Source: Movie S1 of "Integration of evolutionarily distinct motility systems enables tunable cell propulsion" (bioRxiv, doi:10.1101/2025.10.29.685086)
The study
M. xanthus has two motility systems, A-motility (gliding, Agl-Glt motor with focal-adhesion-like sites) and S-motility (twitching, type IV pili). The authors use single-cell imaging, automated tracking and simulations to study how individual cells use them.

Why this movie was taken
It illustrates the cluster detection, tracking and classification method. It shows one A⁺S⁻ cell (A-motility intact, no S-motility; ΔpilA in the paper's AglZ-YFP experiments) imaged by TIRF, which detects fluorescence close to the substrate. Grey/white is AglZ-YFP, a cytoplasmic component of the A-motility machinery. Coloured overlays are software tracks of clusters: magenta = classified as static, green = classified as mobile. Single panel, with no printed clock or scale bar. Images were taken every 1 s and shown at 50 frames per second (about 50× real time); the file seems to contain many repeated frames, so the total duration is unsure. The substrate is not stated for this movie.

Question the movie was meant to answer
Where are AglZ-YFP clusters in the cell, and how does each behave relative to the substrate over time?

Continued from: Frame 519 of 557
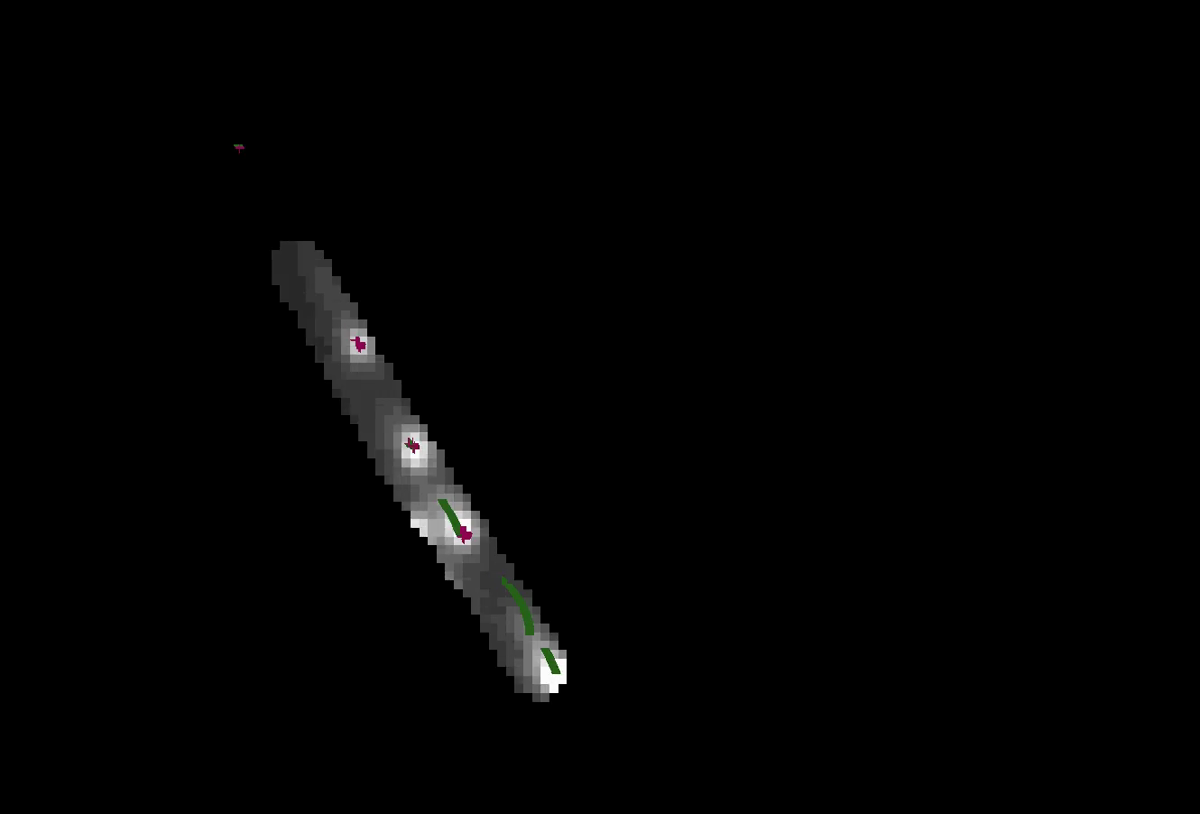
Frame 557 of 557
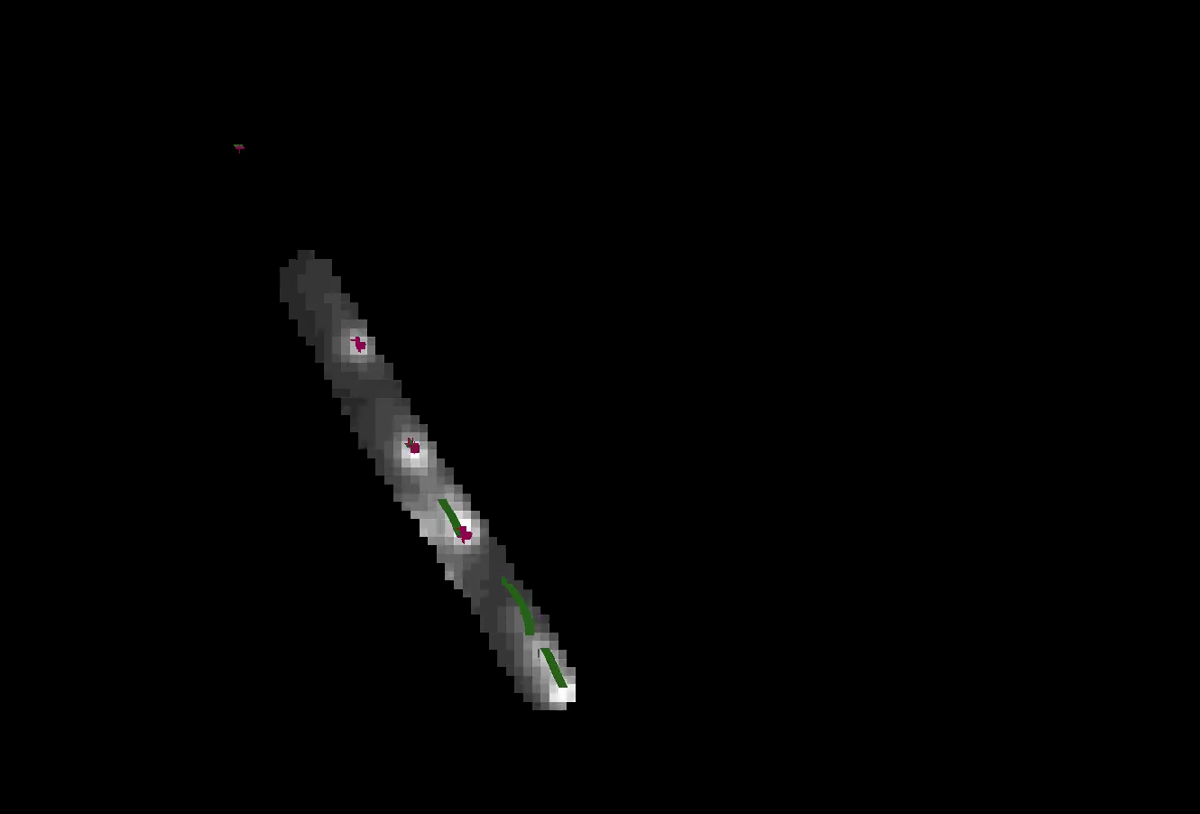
The cell keeps gliding, and its leading pole still carries AglZ-YFP forward without anchoring its brightest part. The polar cluster's mobile track lengthens as both poles advance by a similar small step. The bright core narrows at the extreme tip by the end, while a weaker tail extends behind it. Parts of this tail keep their ground position and moderate brightness as the core moves on, so some AglZ may be starting to stay behind on the substrate, though polar signal spreading out could look similar. With no static track there, a new adhesion is not shown.

All three body clusters remain fixed to the ground, so the cell slips further forward over them. The lagging pole edges closer to the rearmost one but has not reached it, so the movie ends before showing that site's fate. The flank signal loses its brightest edge. AglZ may be leaving, but the signal lies at the cell outline, so a shift in segmentation could have cut part of it off. Its earlier rearward creep already set it apart from the fixed sites, so its identity as a second adhesion is doubtful.

Overall, static body sites and a mobile polar pool coexist, with one clear polar-to-static conversion seen.

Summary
An A⁺S⁻ cell should move only by Agl-Glt gliding. In earlier work, complexes assembled at the leading pole, coupled to the substrate, and the motor drove the cell forward over them (PMC9481161, PMC11444678). Consistent with this, both poles advance about 0.4 cell length between frames 1 and 557, without reversing, while the tracked body AglZ-YFP clusters keep their place on the ground. The file holds 39 successive images at most, so this would take under 40 s if each were one 1-s exposure, but the real duration is unsure. The AglZ-rich leading pole carries a mobile cluster until about frame 120. Its track then turns static, and by frame 295 the tip has glided past it, leaving a probable new adhesion that keeps only part of the polar pool. The rearmost patch fades into the background by about frames 150–185, as the lagging pole approaches but before it arrives. The pole rebuilds its AglZ pool (frames 295–369), loses much of it without a clear new static site (frame 445), then reloads (frame 519) and ends still mobile. Older sites dim and recover independently, suggesting AglZ exchange or changing membrane height.

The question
The movie answers this clearly for this cell's tracked clusters. AglZ-YFP clusters lie at the leading pole and along the body. Body clusters are essentially static on the substrate (frames 69–557), so they slip rearward relative to the cell; their brief mobile labels involve almost no displacement. Polar clusters move forward with the tip (frames 69, 369 and 557). Classification is not a fixed identity: one polar cluster becomes static (frames 120–295), while the next disperses or leaves the TIRF field (frame 445), leaving at most a faint stationary haze. The evidence is partial for untracked signals. The flank signal is not static: its peak creeps rearward over the ground by about 7% of a cell length (mostly frames 295–470), then nearly stops. Static position fits anchoring but does not measure force or attachment.

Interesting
First, gliding stays nearly constant while cluster brightness varies and the polar pool collapses. AglZ amount may not set speed, perhaps because few engaged motors suffice. Confidence is high in the observation for this cell, low in the cause; correlate speed with cluster number and intensity across many cells, with traction measurements.

Second, polar accumulation led to one strong anchored site but not another, leaving a longer stretch behind the tip with no distinct adhesion. Engagement may be a separate, chancy step after assembly. Confidence is moderate to low from two cases; co-image AglZ with CglB or a Glt protein, and vary substrate adhesiveness.

Third, the two older body sites and the new one lie toward one flank and hold still, while the signal on the opposite flank creeps rearward. This could reflect a preferred, perhaps helical, motor path on one side, with a loosely coupled complex slipping backward on the other. Confidence is low, since AglZ exchange between neighbouring spots could mimic creep, and the flank signal sits at the mask edge and could belong to a masked neighbour. Unmasked images with a membrane marker and 3D super-resolution would test both.

